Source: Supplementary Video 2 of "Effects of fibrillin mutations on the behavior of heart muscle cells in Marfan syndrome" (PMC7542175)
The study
The authors differentiate human induced pluripotent stem cells from a Marfan syndrome patient, and the isogenic line with the mutation repaired by CRISPR-Cas9, into cardiomyocytes, and compare their mechanical and electrical behaviour. The mutation is in FBN1 (c.3725G>A, exon 30), the gene for the extracellular matrix protein fibrillin-1.

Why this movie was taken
It is the representative clip of the uncorrected Marfan culture; a companion clip shows the corrected line. Cultures in this analysis were 25 days old. In this system cardiomyocytes grow as a layer on top of a basal layer of other cells. The view is a single greyscale panel, with no fluorescent marker described; no drug or stretch is described for these clips. Filmed at 30 frames per second; many frames in this file are repeats, so real time per file frame is uncertain. No clock or scale bar is visible in the first and last frames. Such clips were analysed with Musclemotion software, which compares pixel intensities of each frame with a reference frame.

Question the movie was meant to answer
What movement, if any, does the Marfan cardiomyocyte culture show, and what are its size, timing and spatial extent?

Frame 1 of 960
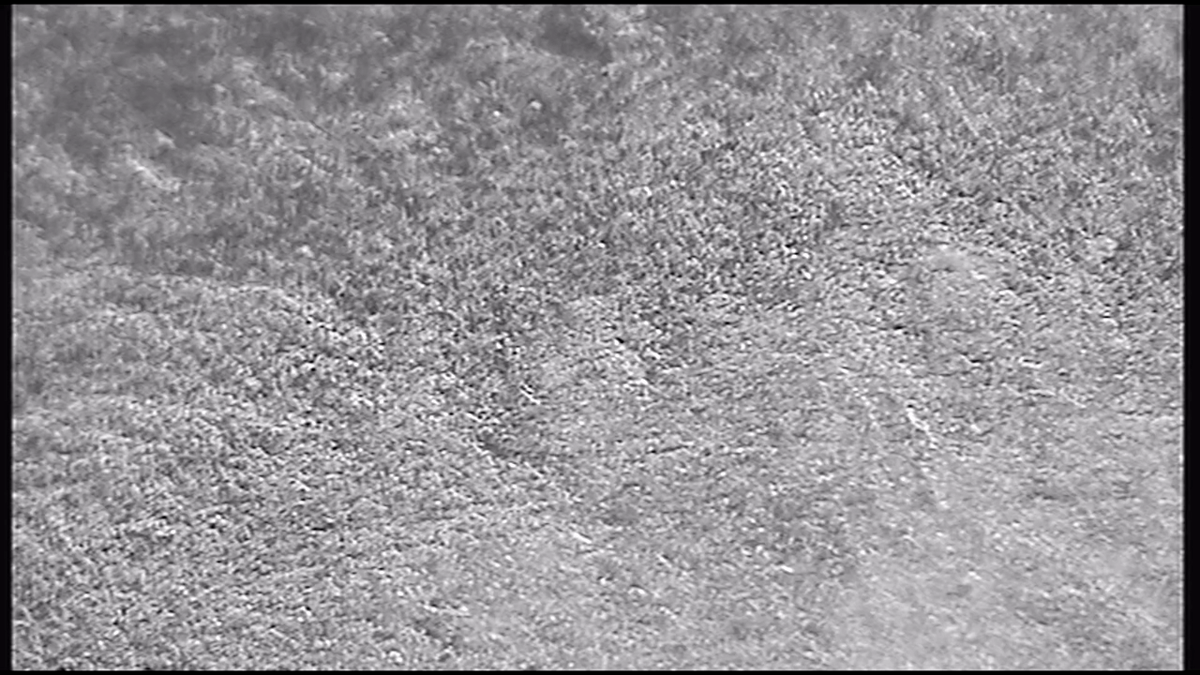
This is a crowded, multilayered culture of Marfan patient cells: 25-day-old cardiomyocytes lying on a basal layer of other cells. In cardiomyocytes generally, an action potential opens calcium channels, calcium release from the sarcoplasmic reticulum engages actin and myosin, and the sarcomeres shorten until calcium is pumped away again. Stem-cell-derived cardiomyocytes often fire spontaneously, and gap junctions can spread each beat through a connected sheet. Each contraction also pulls on neighbours, basal cells and matrix. Fibrillin-1 builds extracellular microfibrils that support elastic tissue and help to control TGF-β availability, so the FBN1 mutation probably acts from outside the contractile machinery, by changing what the cells pull against or the signals they receive. The movie tests whether this culture moves, how far, how regularly and over what area.

For now, the cells form a continuous, densely granular layer without obvious gaps, and individual borders cannot be made out. The smoother and coarser areas suggest uneven thickness or height, although focus could contribute, and the few short bright strands may be folds or fibrous edges. Unlabelled contrast cannot separate cardiomyocytes from basal cells or show fibrillin. A single frame also cannot tell whether the sheet is relaxed, contracting or quiescent, so this is only a reference position.

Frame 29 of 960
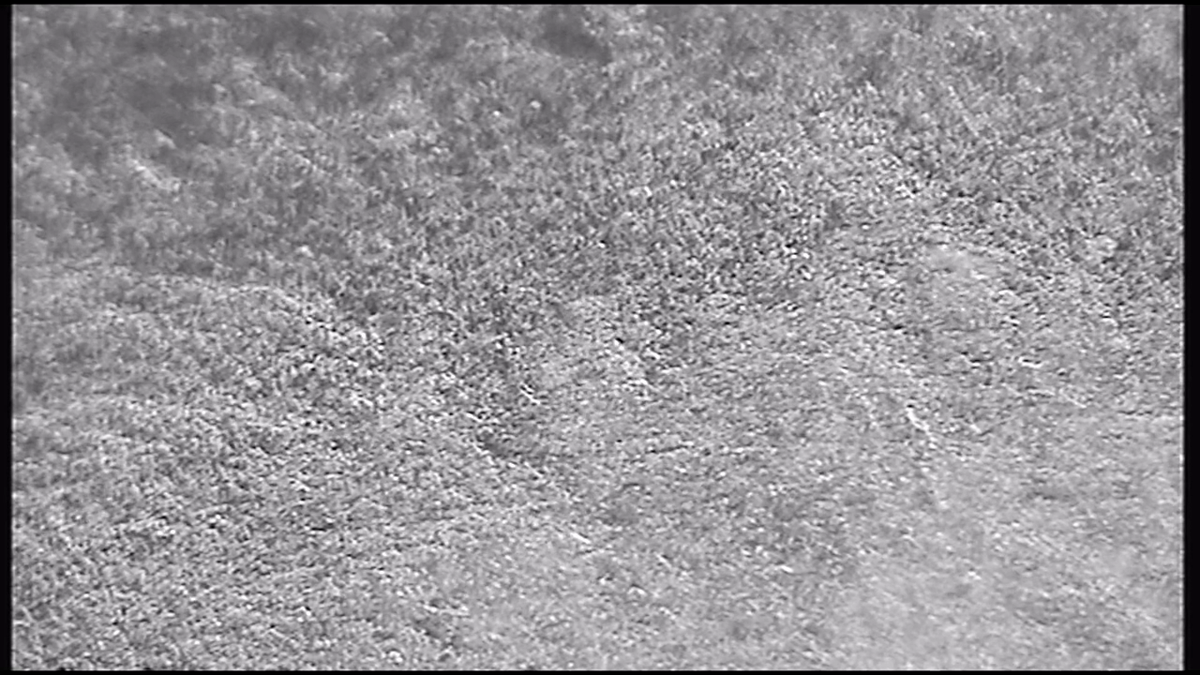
The Marfan cardiomyocytes contract once in this interval, as a sheet, and are almost fully relaxed again in the current frame. From about frame 13 the layer is first drawn slightly toward its smoother end. Near frame 20 it swings back the other way, reaches its furthest point at frames 21 to 23, and then eases home. Where the coarse granular cells meet the smooth patch, the two sides move toward each other by roughly 2.5% of the distance between them, which is what shortening sarcomeres should do to the tissue they span. The swing moves most of the layer by little more than a thousandth of the field's width, so it is easy to miss by eye.

The two steps have a likely explanation. Cardiomyocytes at or beyond the smoother end probably shorten first and stretch their still-relaxed neighbours; calcium then rises in the rest of the sheet, which contracts and pulls everything back. The swing takes about a tenth of a second at the nominal rate and the return two to three times longer, as expected if calcium release is fast and its removal by SERCA and sodium-calcium exchange is slower. One beat cannot show a rhythm.

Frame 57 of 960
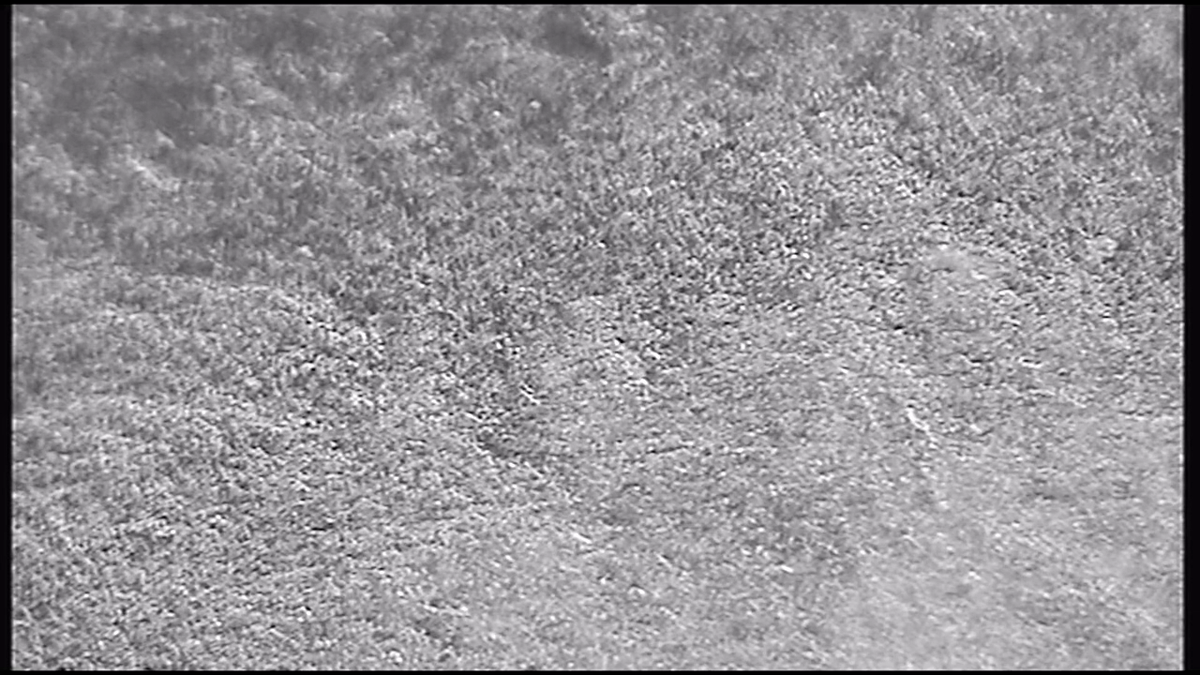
The Marfan culture rests between beats, and the last small residue of the previous contraction disappears early in this interval. From then on the strand, the smooth patch and the coarse granular cells hold their places to within a small fraction of the movement seen during the beat. The slight softening and sharpening of the texture has no shared direction, so it is not shortening.

In cardiomyocytes generally, this is the phase when cytosolic calcium is low, few cross-bridges are attached, and spontaneously active cells drift slowly back toward threshold. The return to the original positions suggests that the attached basal layer, matrix and titin restore the sheet's shape elastically, with no visible creep. The pause is already about a second long at the nominal rate, much longer than the contraction before it, which suits a slow spontaneous rhythm. A second beat is still needed to show one, and nothing here bears on the FBN1 mutation.

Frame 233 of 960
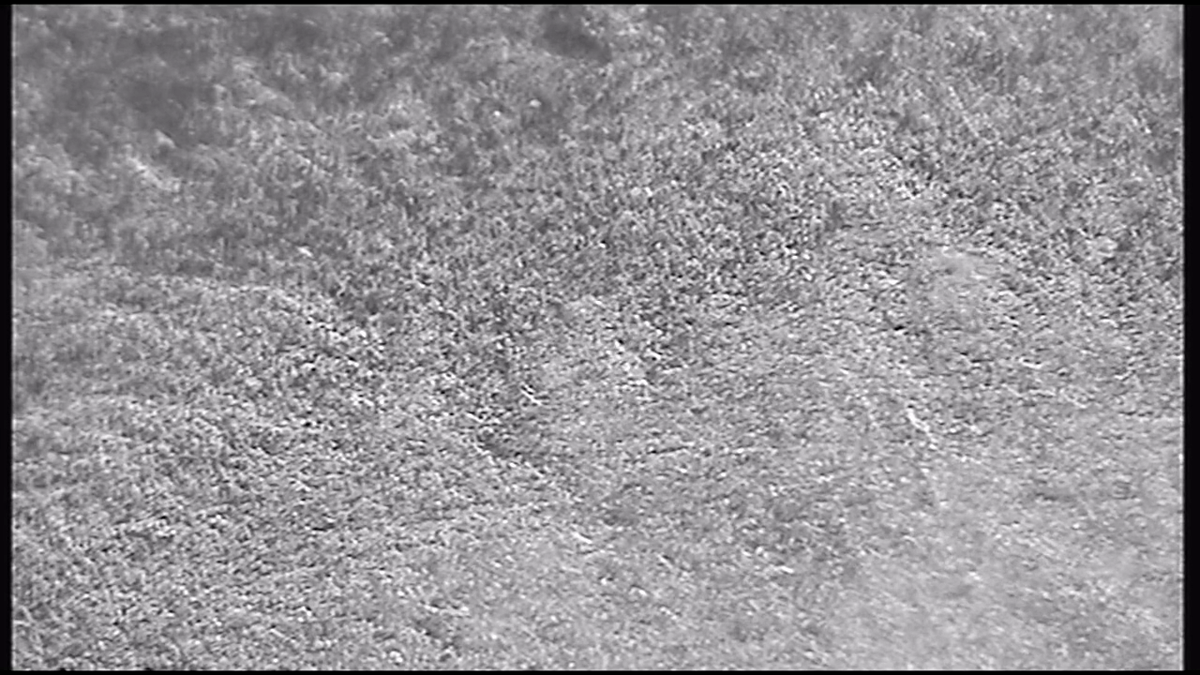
The Marfan cardiomyocytes beat three more times in this interval, with furthest points near frames 75, 129 and 185, and a fourth beat is starting in the current frame. Successive beats are 54 to 56 frames apart, or about 1.8 seconds at the nominal rate, and between them the layer returns to the same resting position. This is regular spontaneous pacemaking in a connected sheet.

Each beat repeats the same two steps: a slow, small pull toward the smoother end, then a quicker and larger swing back. In the current frame the strand and the smoother end are still displaced by the early pull, while the coarse granular cells above the smooth patch have already begun to move toward it. The early pull is about twice as large at the smoother end as at the granular end, so the cells that shorten first probably lie there or just outside the view. The rest of the layer would then be stretched passively before its own cells contract. The darkest, smooth-looking corner hardly moves, so cardiomyocytes may be absent, weak or well anchored there.

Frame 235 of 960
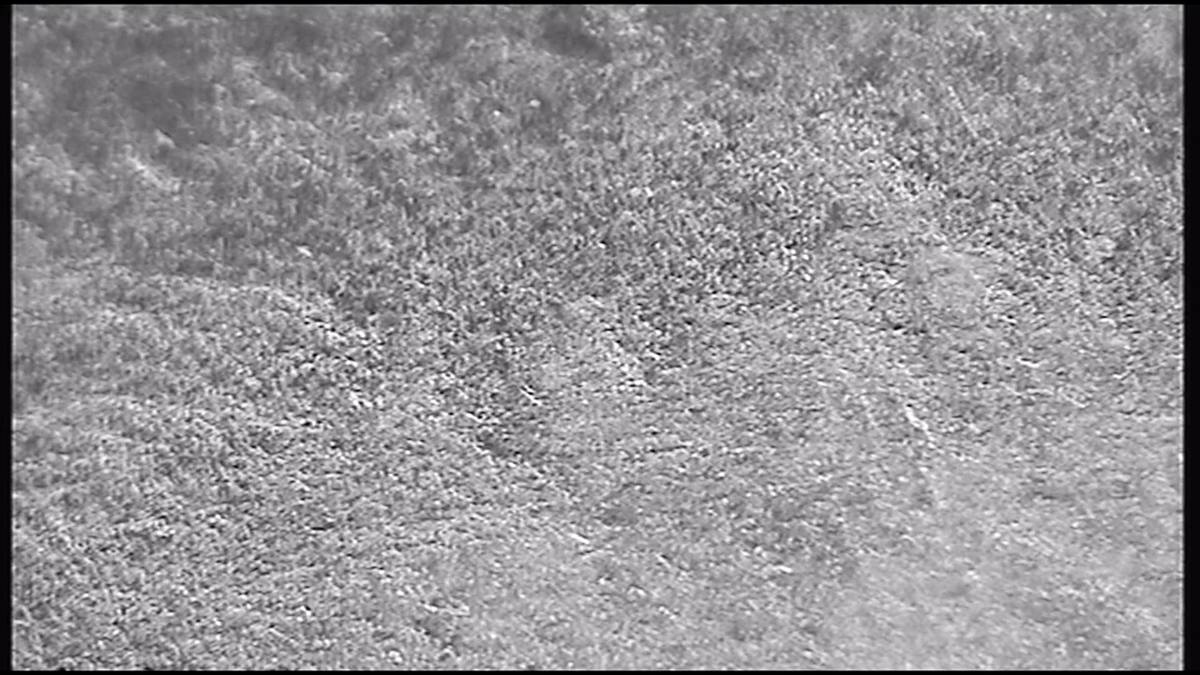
The Marfan cardiomyocytes contract across the sheet in this single short step: the early pull toward the smoother end gives way to the main swing in the opposite direction. The smooth patch moves much the furthest, by about 2.5 thousandths of its surroundings' visible width, and the coarse granular cells beside it, the strand and the middle of the layer follow the same sideways reversal. The far granular end has moved less than half as far.

A large movement within about 0.07 seconds at the nominal rate fits the upstroke of a beat, when calcium released from the sarcoplasmic reticulum engages many cross-bridges almost together. The difference between the two ends means that the sheet does not reach the same stage everywhere at once. The contraction near the smooth patch is leading, and the granular end is lagging by a step or so. Such a lag could come from electrical conduction, from different excitation-contraction delays in different cells, or from slack being taken up in a compliant layer. Motion alone cannot separate them.

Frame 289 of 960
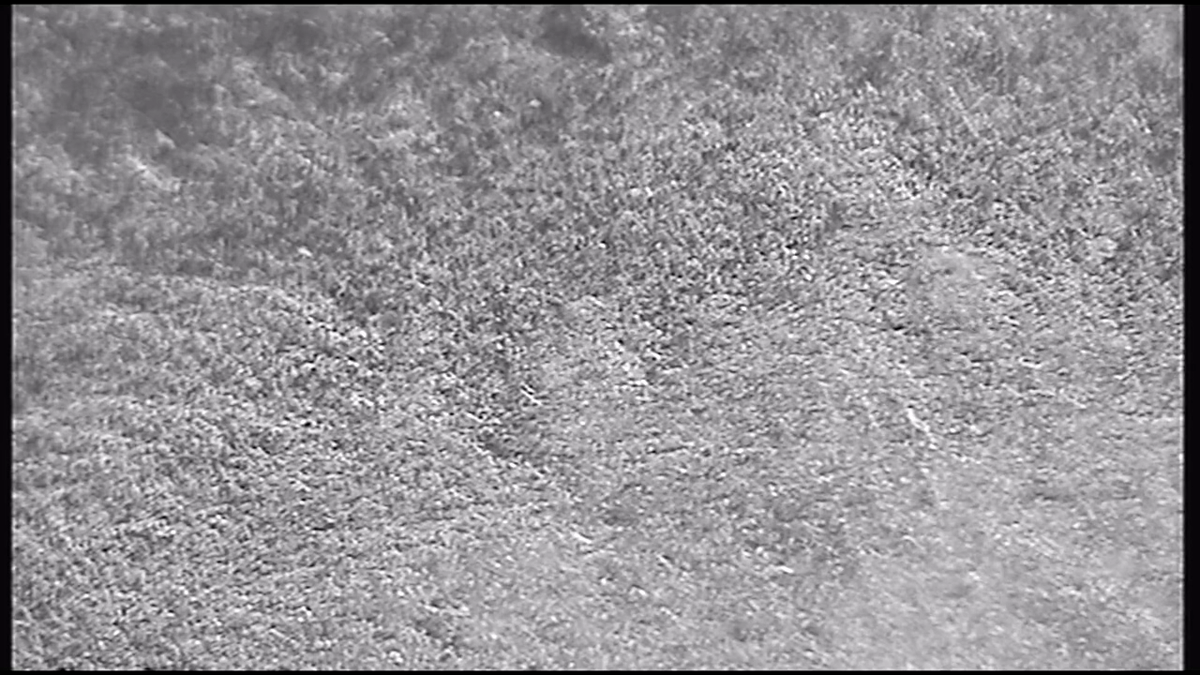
The Marfan sheet finishes one contraction, rests, and starts the next in the current frame. The beat already under way peaks near frame 237 and relaxes over the next third of a second at the nominal rate. The layer then stays still until about frame 283, when the slow pull toward the smoother end begins again. In the current frame that pull still displaces the strand, which sits slightly farther from the smooth patch, while the coarse granular cells have begun to move toward the patch and the patch is starting to shift.

The same sequence thus returns at the same pace, as expected when a pacemaking group excites a coupled sheet. The cells around the smooth patch turn from being stretched to shortening before those at the far granular end, which are still being pulled the other way. For a moment, then, early cells shorten while later ones lengthen. Part of the early force is spent on stretching relaxed neighbours, which reduces the net movement even if every cell contracts normally.

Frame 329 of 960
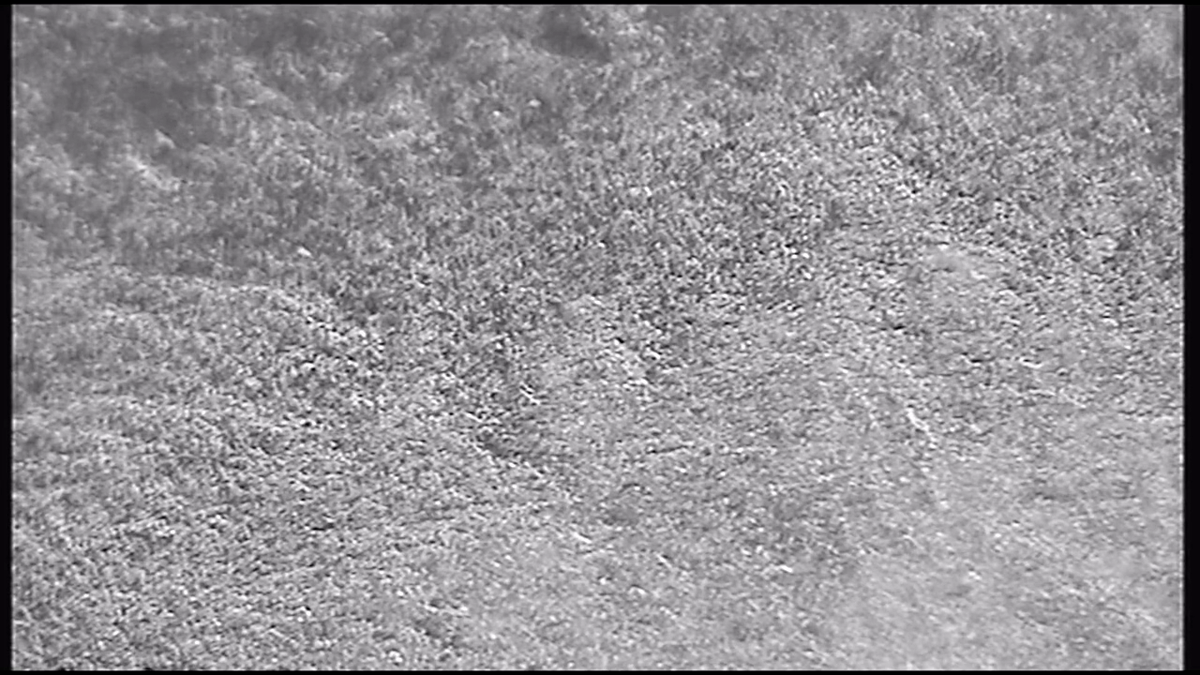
The cardiomyocytes complete their contraction at the start of this interval, relax, and rest. The layer swings to its furthest point near frame 293, with the coarse cells and the smooth patch closing on each other, and is nearly home by about frame 301. The dark seams and the upper edge of the patch regain their sharpness as the cells return to place. Strand, patch and granular cells all recoil, so the recovery is mechanical and not merely a change of contrast.

In a relaxing cardiomyocyte, SERCA and the sodium-calcium exchanger clear calcium, cross-bridges detach, and titin and the stretched surroundings restore length. The return takes about a quarter of a second at the nominal rate, slower than the swing that preceded it. The layer then holds the same resting position as before for almost a second, so the attached basal layer and matrix recoil without visible lasting strain. The recoil shows working elastic support, but it cannot say how much of that support depends on fibrillin-1.

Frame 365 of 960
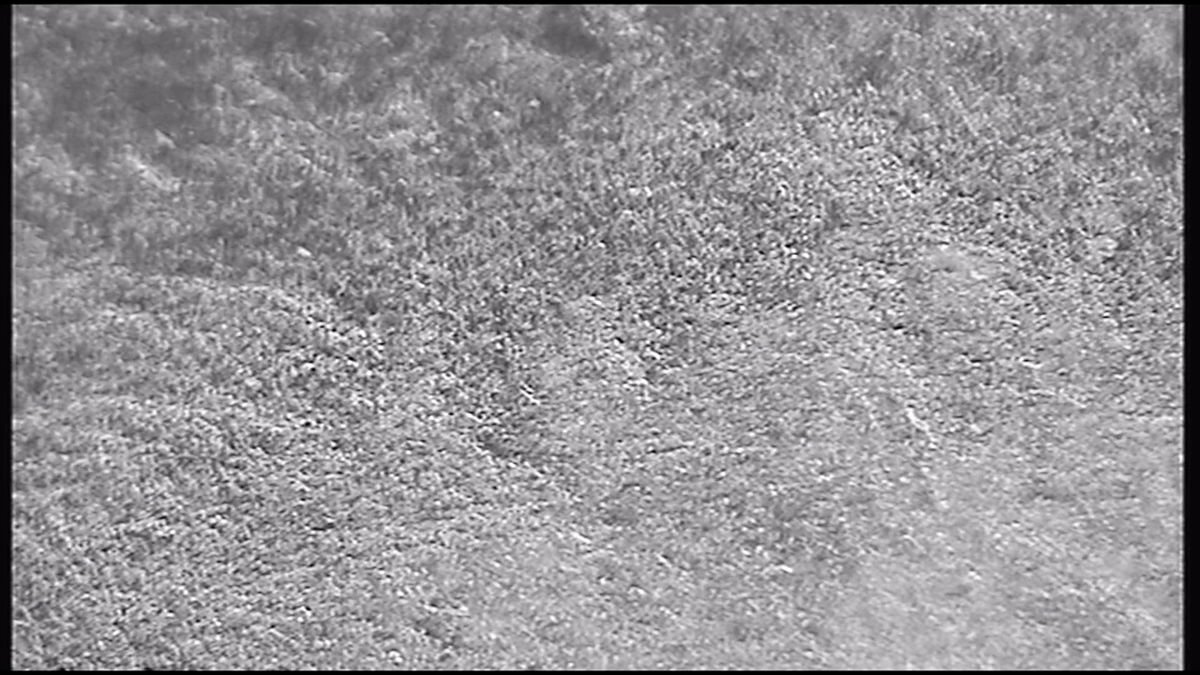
The Marfan cardiomyocytes beat once, midway through this interval, and are at rest again in the current frame. The slow pull toward the smoother end starts near frame 337, the main swing follows at about frame 343, and the layer is furthest displaced near frame 347 before it recoils. The brief softening of the granular texture at this time accompanies real movement: the coarse cells and the smooth patch draw together by about 2.5% and separate again.

The beat comes 54 frames after the last one and is nearly the same size, so the pacemaking cells are firing at a steady pace and each action potential recruits a similar contraction. Such repeatability suggests that calcium stores refill fully between beats. The movement extends from the smoother end to the granular end, which makes a single coupled sheet more likely than an isolated twitching patch, although passive cells could be carried along. Nothing in the beat itself points to fibrillin-1.

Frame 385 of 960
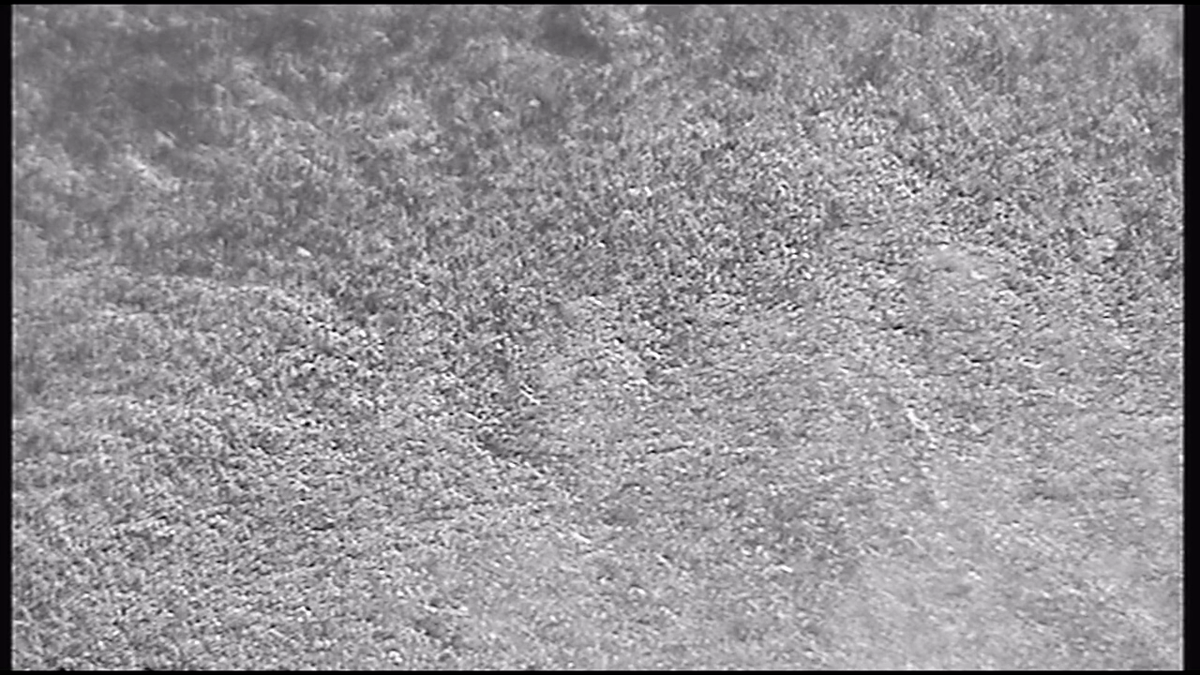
The Marfan culture is in the resting phase between two beats. The small bright body, the ridge below it and the pale fold keep their places throughout, as do the patch and strand, and the slightly softer grain is not accompanied by any shared movement. Calcium is probably low and the pacemaking cells are recovering toward their next discharge.

The interval covers about two-thirds of a second at the nominal rate, and the previous beats were about 1.8 seconds apart, so a quiet stretch of this length is expected. It does not indicate weak cells or failed firing. The layer's position matches the earlier rests, which shows that the repeated contractions are not visibly dragging it along. Any steady tension held by neighbours, basal cells and matrix would be invisible here.

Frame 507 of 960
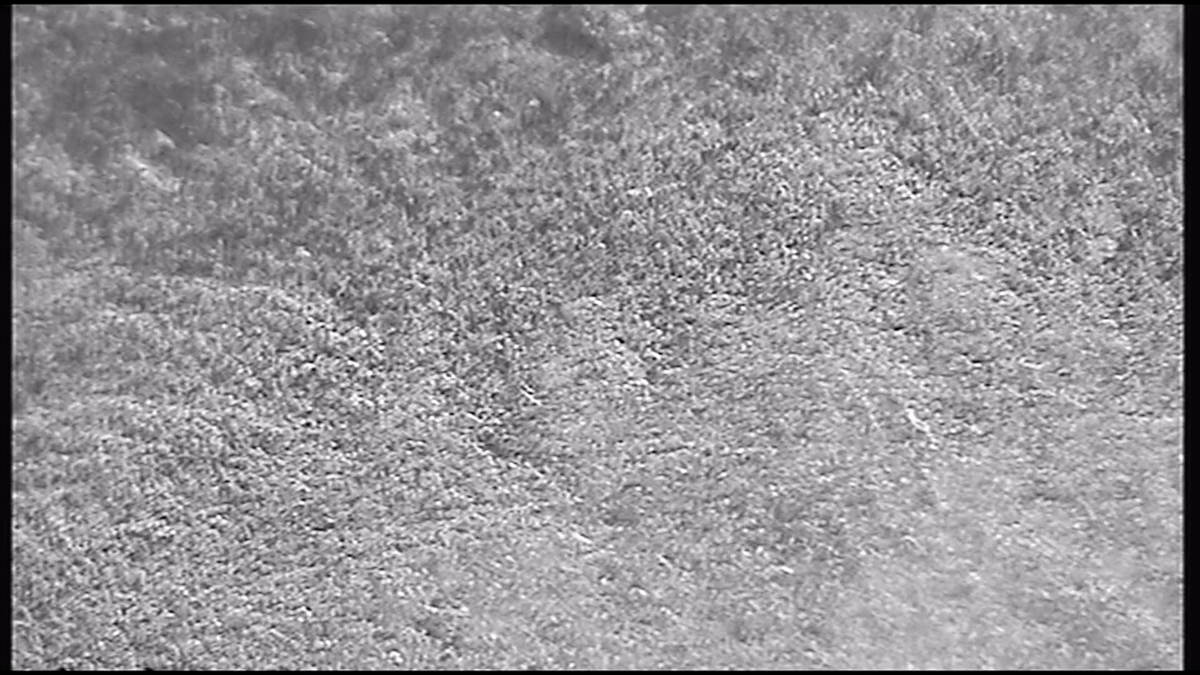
The Marfan cardiomyocytes complete two beats in this interval, near frames 403 and 457, and a third is under way in the current frame. Their spacing remains about 54 frames, so pacemaking is regular. At each beat the strand, the smooth patch, the granular cells and the small bright body all shift and return; the change in the granular pattern near frame 458 is the second contraction at its height.

In the current frame the layer is at the height of its early pull toward the smoother end. The displacement is largest there and weakens toward the far granular end. Only the coarse cells above the smooth patch have started the opposing movement. This gradient is what a group of cells at or beyond the smoother end would produce by shortening before the others. The later cells are probably still relaxed and yield to the pull. An alternative is a single contraction in cells held unevenly by the basal layer, but it would not easily explain why the same landmarks move first one way and then further the other way.

